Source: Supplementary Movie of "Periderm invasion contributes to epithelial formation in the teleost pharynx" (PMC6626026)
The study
The authors use transgenic zebrafish, cell tracing, live imaging and tissue sections to ask whether cells of the outer body covering enter the pharynx through the pharyngeal pouches (the future gill slits), and how the lining of the pharynx midline changes during early development.

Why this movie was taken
It is the live-imaging part of the work, complementing fixed sections. A living Tg(krt4:gfp) embryo, with no other treatment described, was dechorionated, immobilised in 0.1% agar at 30 hours post fertilization (hpf) and positioned for a dorso-lateral view. Green is GFP driven by krt4, a keratin gene used as a marker of periderm, the superficial skin layer; the grey background appears to be transmitted light. Single panel. Dual photon laser scanning microscopy, 32 z-positions every 20 min for 18 h; how the z-positions were combined or selected for the movie is not stated. The printed clock runs from 30 to 47 hpf. A scale bar is drawn but its length is not given. A white arrow in the last frame was added by the authors.

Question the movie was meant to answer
Where is krt4:gfp signal found in the pharyngeal region over this period, and does its distribution change with time?

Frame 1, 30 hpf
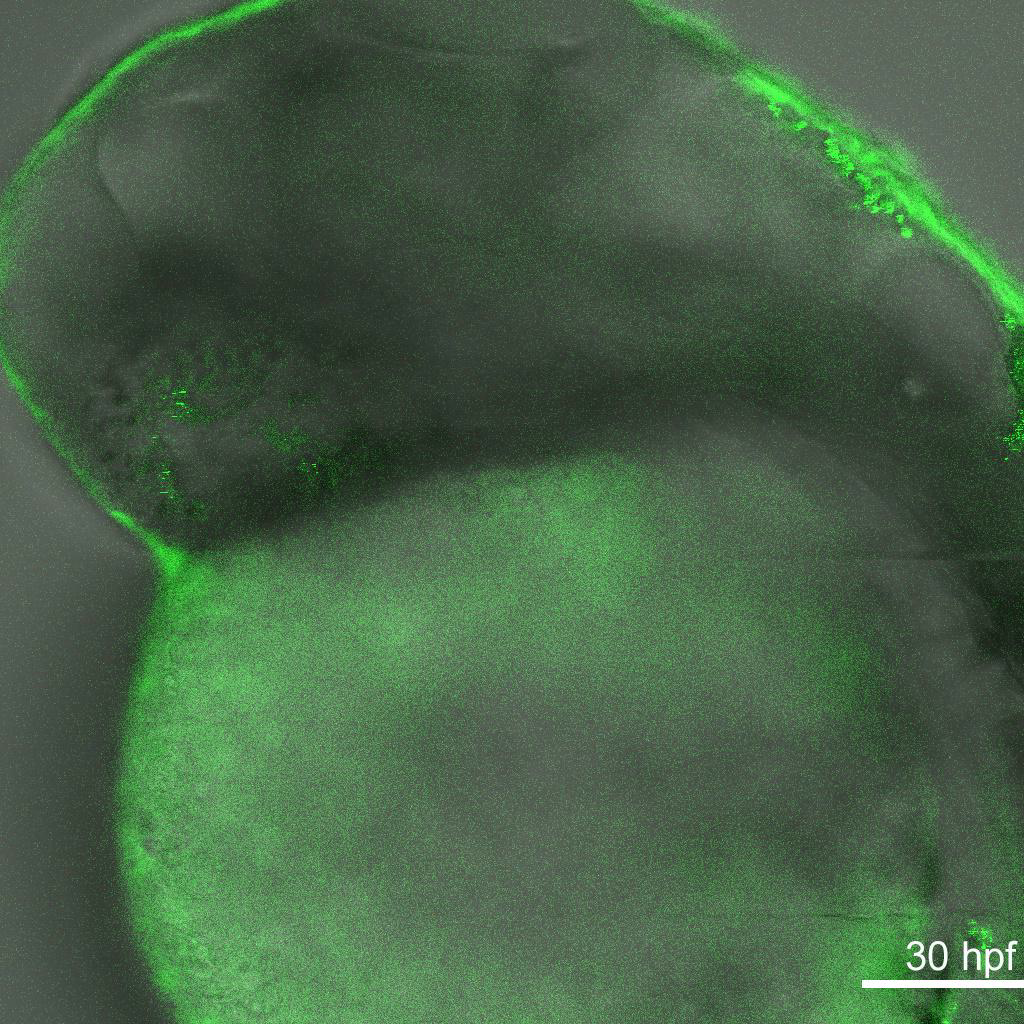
The embryo's outer covering is two-layered at this age: a flat, tightly joined periderm over basal epidermal cells. Periderm expresses keratin genes such as krt4, so GFP here reports krt4 promoter activity and, because GFP is stable, also recent expression. The marker is not strictly periderm-specific: another krt4 reporter labels both skin layers (PMC6778804), so some basal cells may contribute. Beneath the head, between brain and yolk, lies the pharynx, an endodermal epithelium. In zebrafish generally, it sends pouches outward one after another, from front to back, to meet the surface ectoderm; the first two form by 20 hpf and the rest follow about every four hours (PMC4197720). Those contacts are possible entry routes for surface cells. The experiment asks whether krt4-positive cells appear inside the pharynx, though GFP alone cannot separate inward migration from endodermal cells switching on krt4.

At 30 hpf the reporter looks essentially superficial. The covering, probably mainly periderm, forms a thin, continuous bright rim around the head, running into the fold where head meets yolk, while the tissue between brain and yolk, where the pharynx should lie, shows no distinct labelled cells or line. The broad haze over the yolk probably mixes yolk autofluorescence with out-of-focus covering, and specks around the eye may be pigment emission, so neither is evidence of internal periderm. Deep, weak signal could still be missed, making this a baseline rather than proof of absence.

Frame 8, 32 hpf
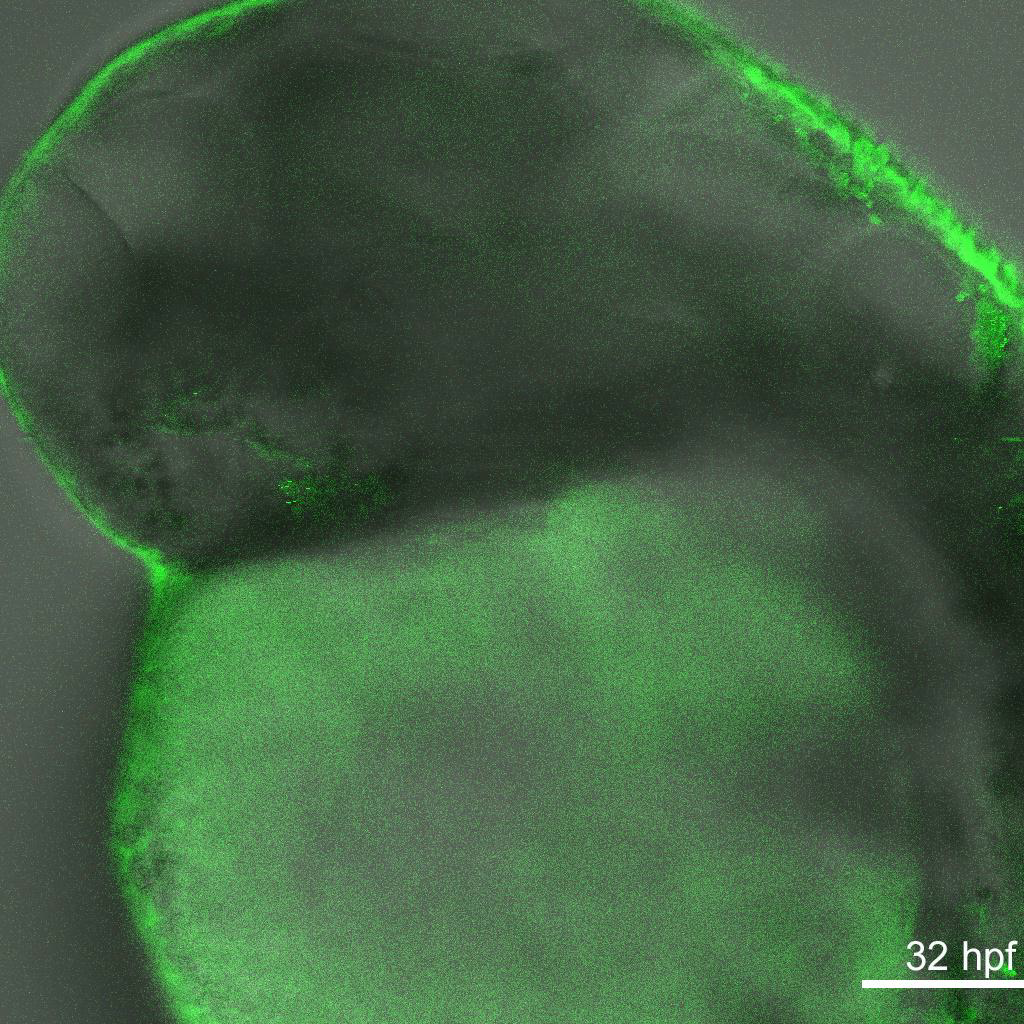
The periderm stays a surface layer through these two hours, and no krt4-positive cells can be seen entering the pharynx from it. Periderm still outlines the head as a continuous sheet and dips into the head-yolk fold, with no labelled strand extending inward. The tissue between brain and yolk remains dark over most of its length, but by 32 hpf a very weak smudge lies just above the bulge of the yolk, behind the eye. It is barely separable from the yolk glow, has no outline and could be spill-over from the yolk, so it is at most a first hint of internal krt4 signal. Pouches should be forming in this tissue at this age (PMC4197720), but their epithelium is not resolved here.

The yolk haze spreads gradually and brightens beneath the head, yet it shows no cell outlines or advancing edge. Slow shifts in yolk shape or embryo position relative to the imaged depth explain this better than new krt4 expression or cell migration.

Granular signal persists below and behind the eye and under the covering near the ear. Its speckled texture fits maturing pigment cells, as suggested earlier for the eye, although some near the ear could be obliquely viewed periderm.

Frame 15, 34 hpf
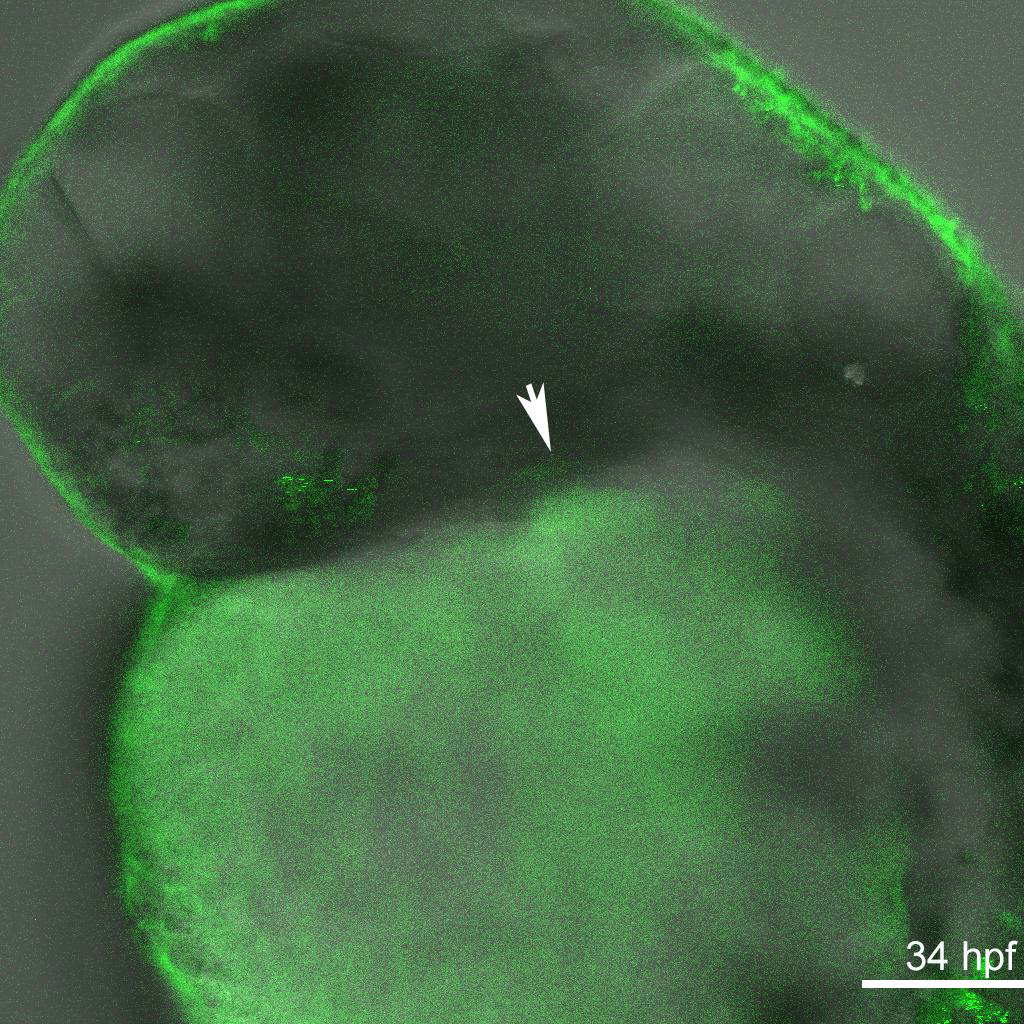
A faint krt4 signal takes hold just inside the pharyngeal region, behind the eye, where the deep tissue meets the yolk. It grows from the bare smudge of 32 hpf: by about 33 hpf it is a small weak patch separable from the yolk bulge, it recurs at nearly the same place in scan after scan, and by 34 hpf it is brighter and slightly elongated. The authors' arrow marks this place from about 34 hpf. It could be a few krt4-positive cells at or near a developing pouch, which would fit surface cells starting to enter there. Endodermal cells switching on krt4 would look similar.

Recurrence makes random noise unlikely, but the evidence is still thin. The patch has no cell outlines, no labelled strand joins it to the covering periderm, and it borders the bright yolk, whose shifting haze could add signal. Whether it persists and grows will be the test.

Periderm elsewhere remains a continuous rim over the head and into the head-yolk fold, with no sign of wholesale inward movement of the sheet.

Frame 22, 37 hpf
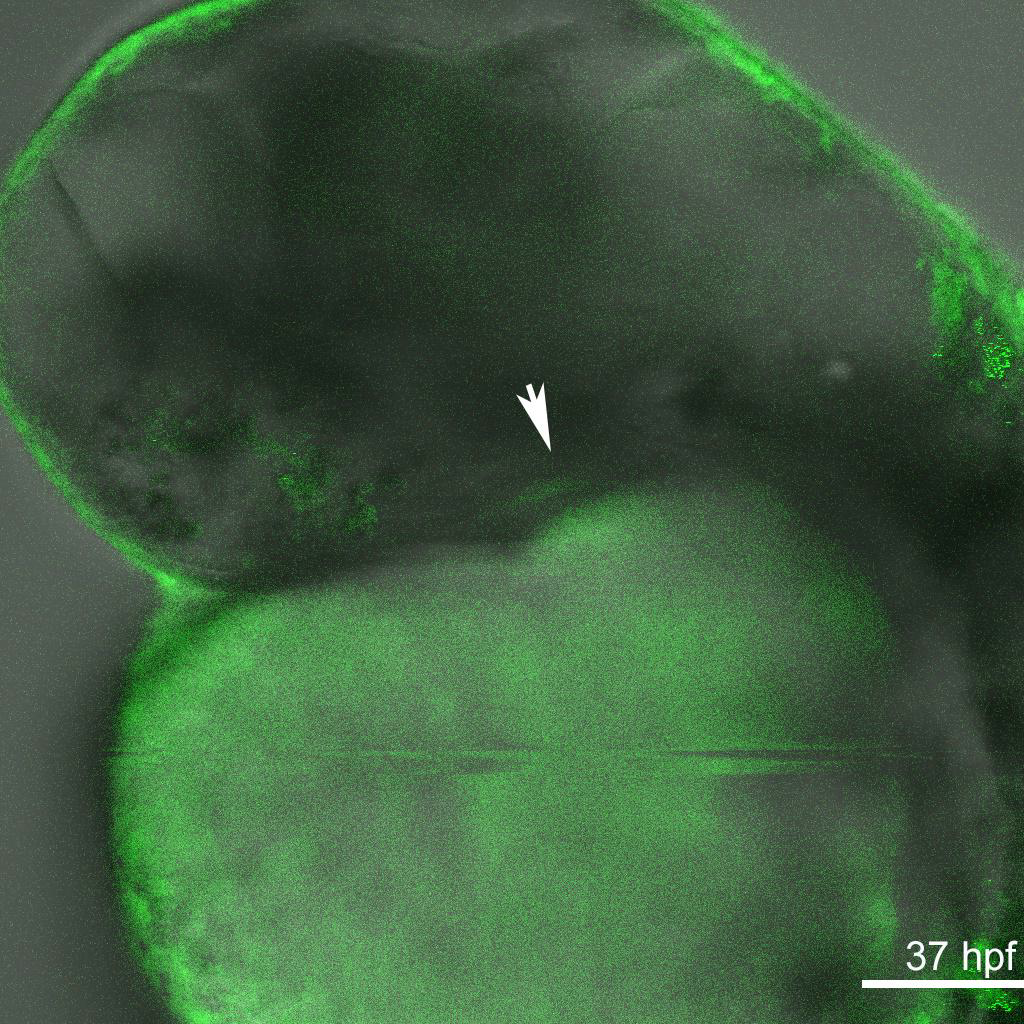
The krt4 signal inside the pharyngeal region persists and resolves into a short streak, so it now looks more like a real labelled structure. The faint patch of 34 hpf becomes clearer from about 36 hpf, and by 37 hpf it lies roughly parallel to the yolk surface with a thin dark gap between them. That gap weakens the earlier worry that yolk haze produced it. An elongated shape would fit a few flattened cells, or an epithelium seen edge-on, in or beside a pouch or the pharyngeal lining. No labelled bridge to the surface periderm is visible, so inward migration and local krt4 activation both remain possible, and some gain in clarity may come from a shift in the imaged depth.

Below the head-yolk fold, periderm now stands off the yolk, leaving a darker wedge. This probably reflects the pericardial space enlarging or the yolk changing shape, since the covering stays continuous.

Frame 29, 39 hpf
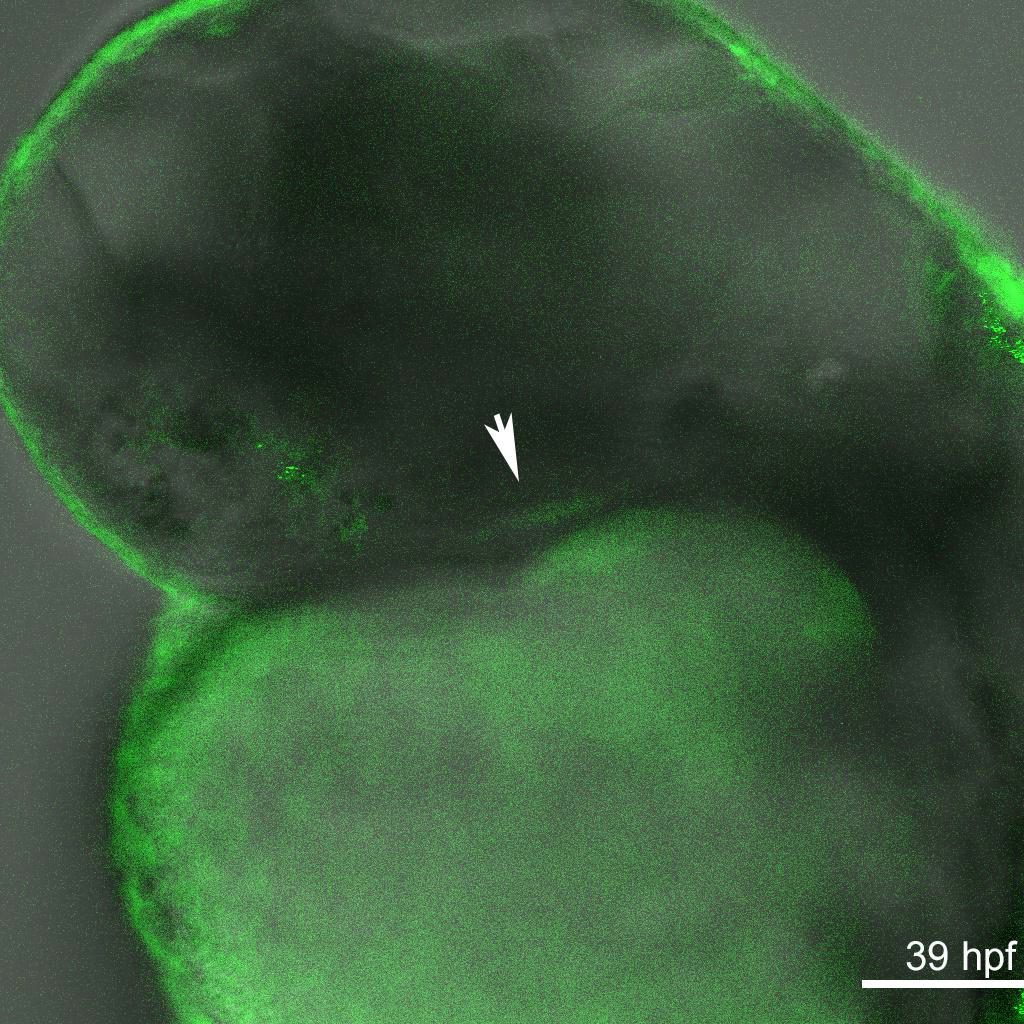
The krt4-positive structure persists in the pharyngeal region and, by 39 hpf, reads as a thin, slightly longer line, with a fainter part reaching forward toward the eye. A line running along the pharynx above the yolk is what a flat epithelial layer seen edge-on would give, so labelled cells are probably arranged along a pouch or the pharyngeal lining rather than as an isolated cluster. The dark gap from the yolk is also clearer, further weakening yolk haze as the source.

Growth is less certain. The line fades and returns during the interval, and its final sharpening coincides with a crisper yolk edge and a smaller granular patch near the ear, so the imaged depth relative to the embryo probably shifted. Some of the extra length may have been there already, out of plane.

Periderm remains continuous over the head, and no labelled path joins it to the line. Inward spread from a pouch and local krt4 activation therefore remain unresolved.

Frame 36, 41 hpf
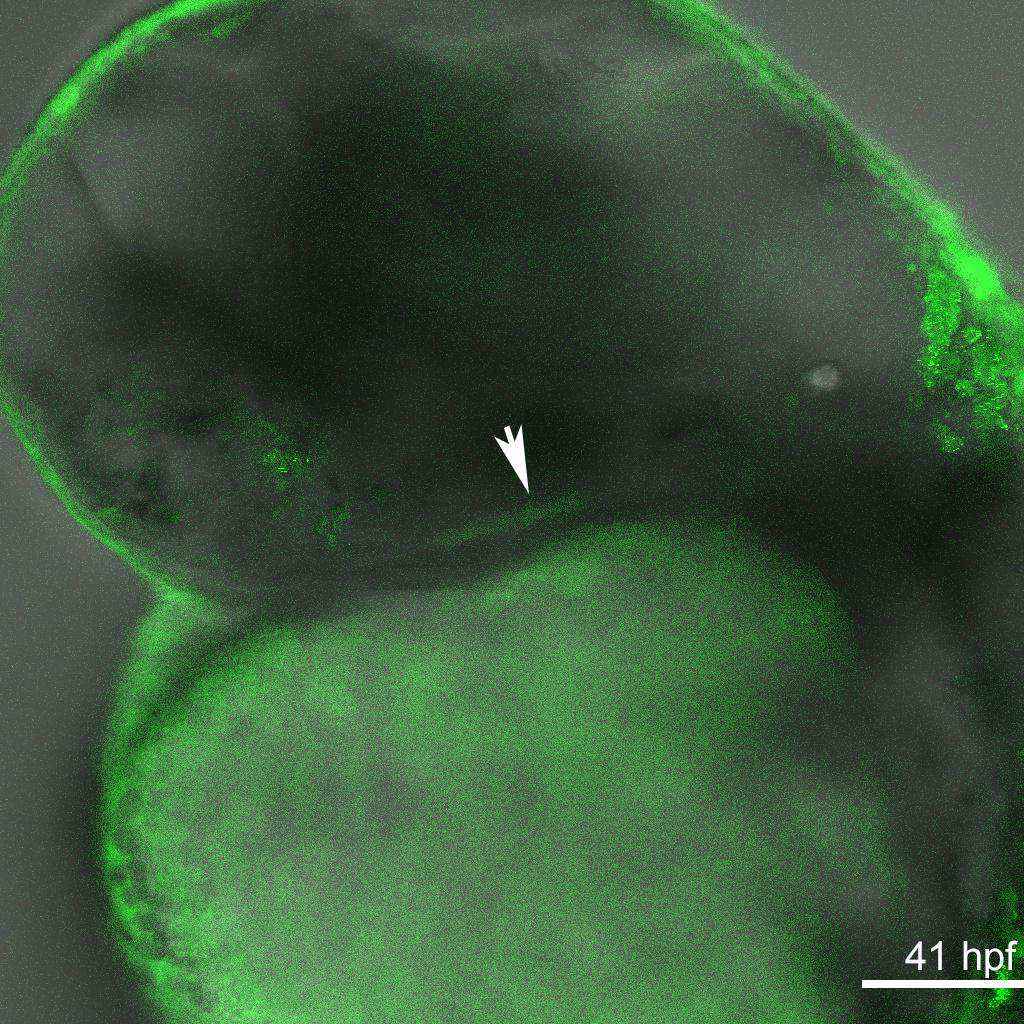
The krt4-positive layer in the pharyngeal region persists and now reads as a more even line. The part reaching forward toward the eye, faint at 39 hpf, is now nearly as clear as the part behind it. This supports labelled cells lying in a flat sheet along a pouch or the pharyngeal lining, seen edge-on, and the line stays separated from the yolk by unlabelled tissue.

Forward spread is not established. The line weakens and recovers within the interval, fading when an otolith in the ear comes into sharp focus, so the imaged depth is shifting and may simply cut the same sheet differently. The patchy granular signal behind the ear also swells and shrinks with these shifts, so its larger area at 41 hpf is not evidence of new krt4 expression or pigment-cell growth.

Periderm remains continuous over the head, with no labelled connection to the inner line, leaving the origin of its cells unresolved.

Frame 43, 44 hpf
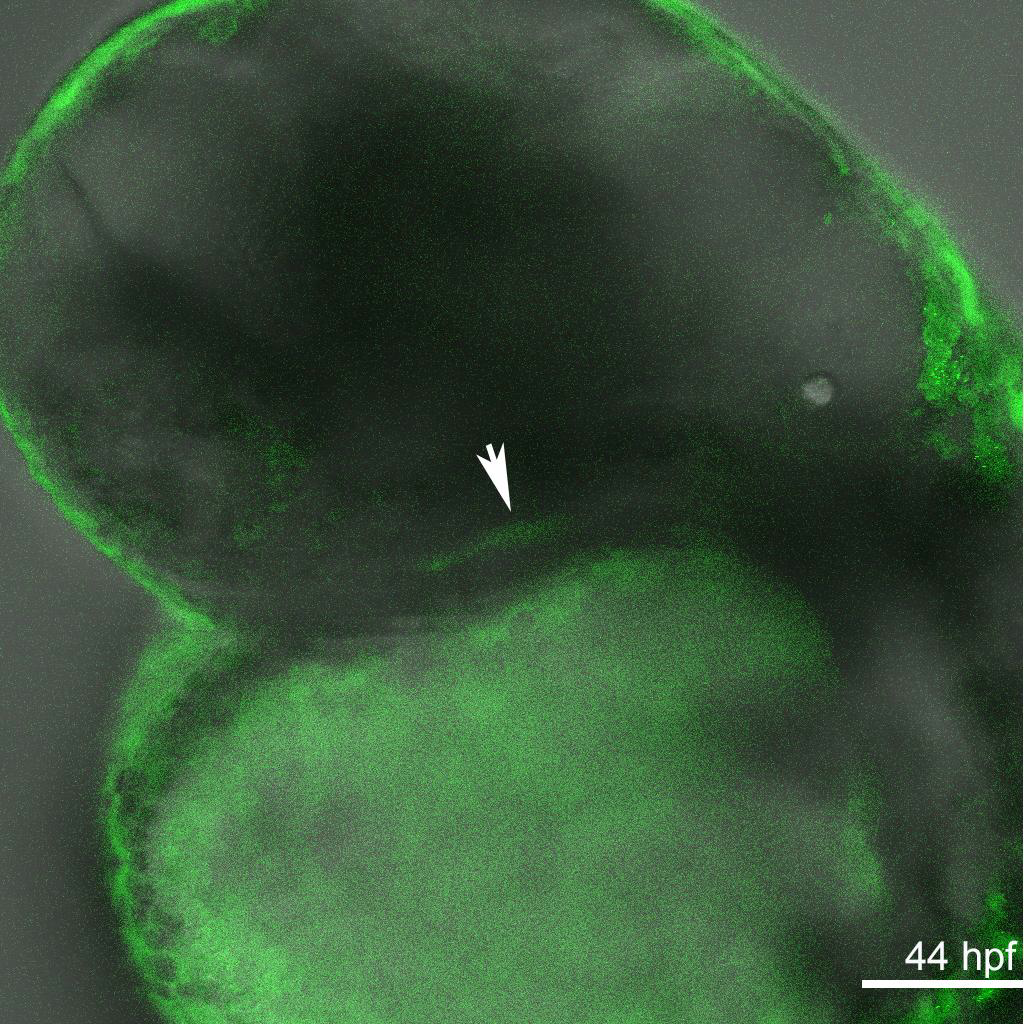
The krt4-positive layer along the pharynx stays in place and becomes a more continuous line, without growing clearly longer. It now holds up even with the otolith in sharp focus, a view in which it faded earlier. That weakens focal shift as the whole explanation, and fits a labelled sheet spanning more depth or accumulating GFP. Depth could still account for some of the gain.

The unlabelled tissue between this layer and the yolk thickens modestly, as the yolk edge recedes more than the line shifts. Yolk use and growth of the tissues under the pharynx probably both contribute. The dark space between covering and yolk below the head-yolk fold also widens, consistent with the enlarging pericardial space suggested earlier.

A very faint haze between ear and yolk in the last hour might be labelled cells farther back in the pharynx, but it has no outline. No labelled path reaches the periderm, so origin remains unresolved.

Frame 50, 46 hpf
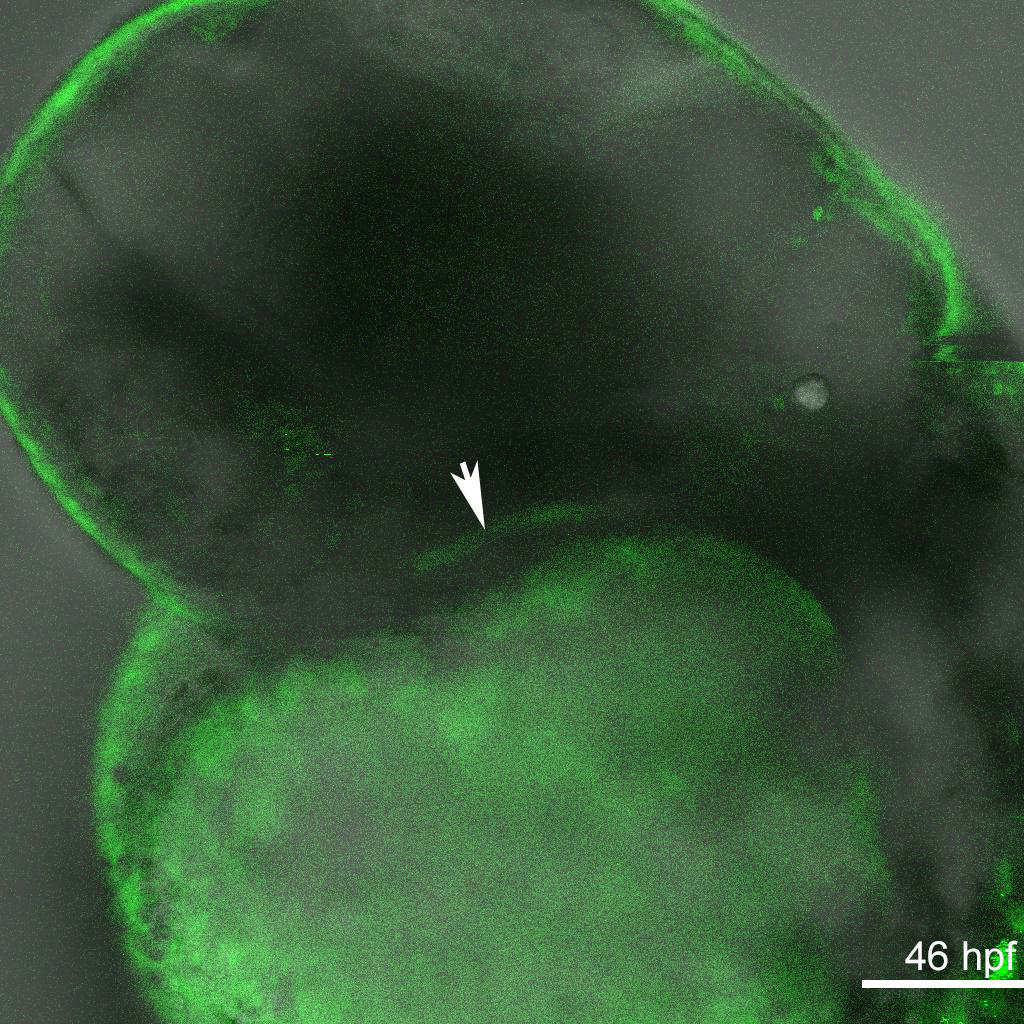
The krt4-positive layer along the pharynx persists and by 46 hpf reads as a longer, fairly continuous line. Its rear end lies farther back than at 44 hpf, but only about where it already reached at 42 hpf, so this is recovery of a known extent rather than new spread toward the ear. It curves over the yolk with unlabelled tissue between, as expected of a flat epithelial lining cut edge-on. The labelled band gradually covers more area, so its cells may be accumulating GFP or filling more of the lining.

The gain is not steady: the line shortens and blurs when the embryo shifts, then returns. In one such shifted view, still at 44 hpf, a second faint labelled streak appears ahead of the line, between its front end and the head-yolk fold. It runs in nearly the same direction as the line, touches neither the line nor the covering, and is not seen in later views of this interval. Labelled tissue may therefore extend toward the mouth at another depth, but one scan cannot show a connection. A break across the tissue behind the ear at 46 hpf shows that the embryo moved during that scan, perhaps through a muscle twitch, which makes the apparent loss of granular signal there unreliable.

Periderm remains continuous into the head-yolk fold, with no complete labelled bridge to the inner layer. Persistence supports a stable krt4-positive epithelium, but does not show whether its cells migrated in or switched on krt4 locally.

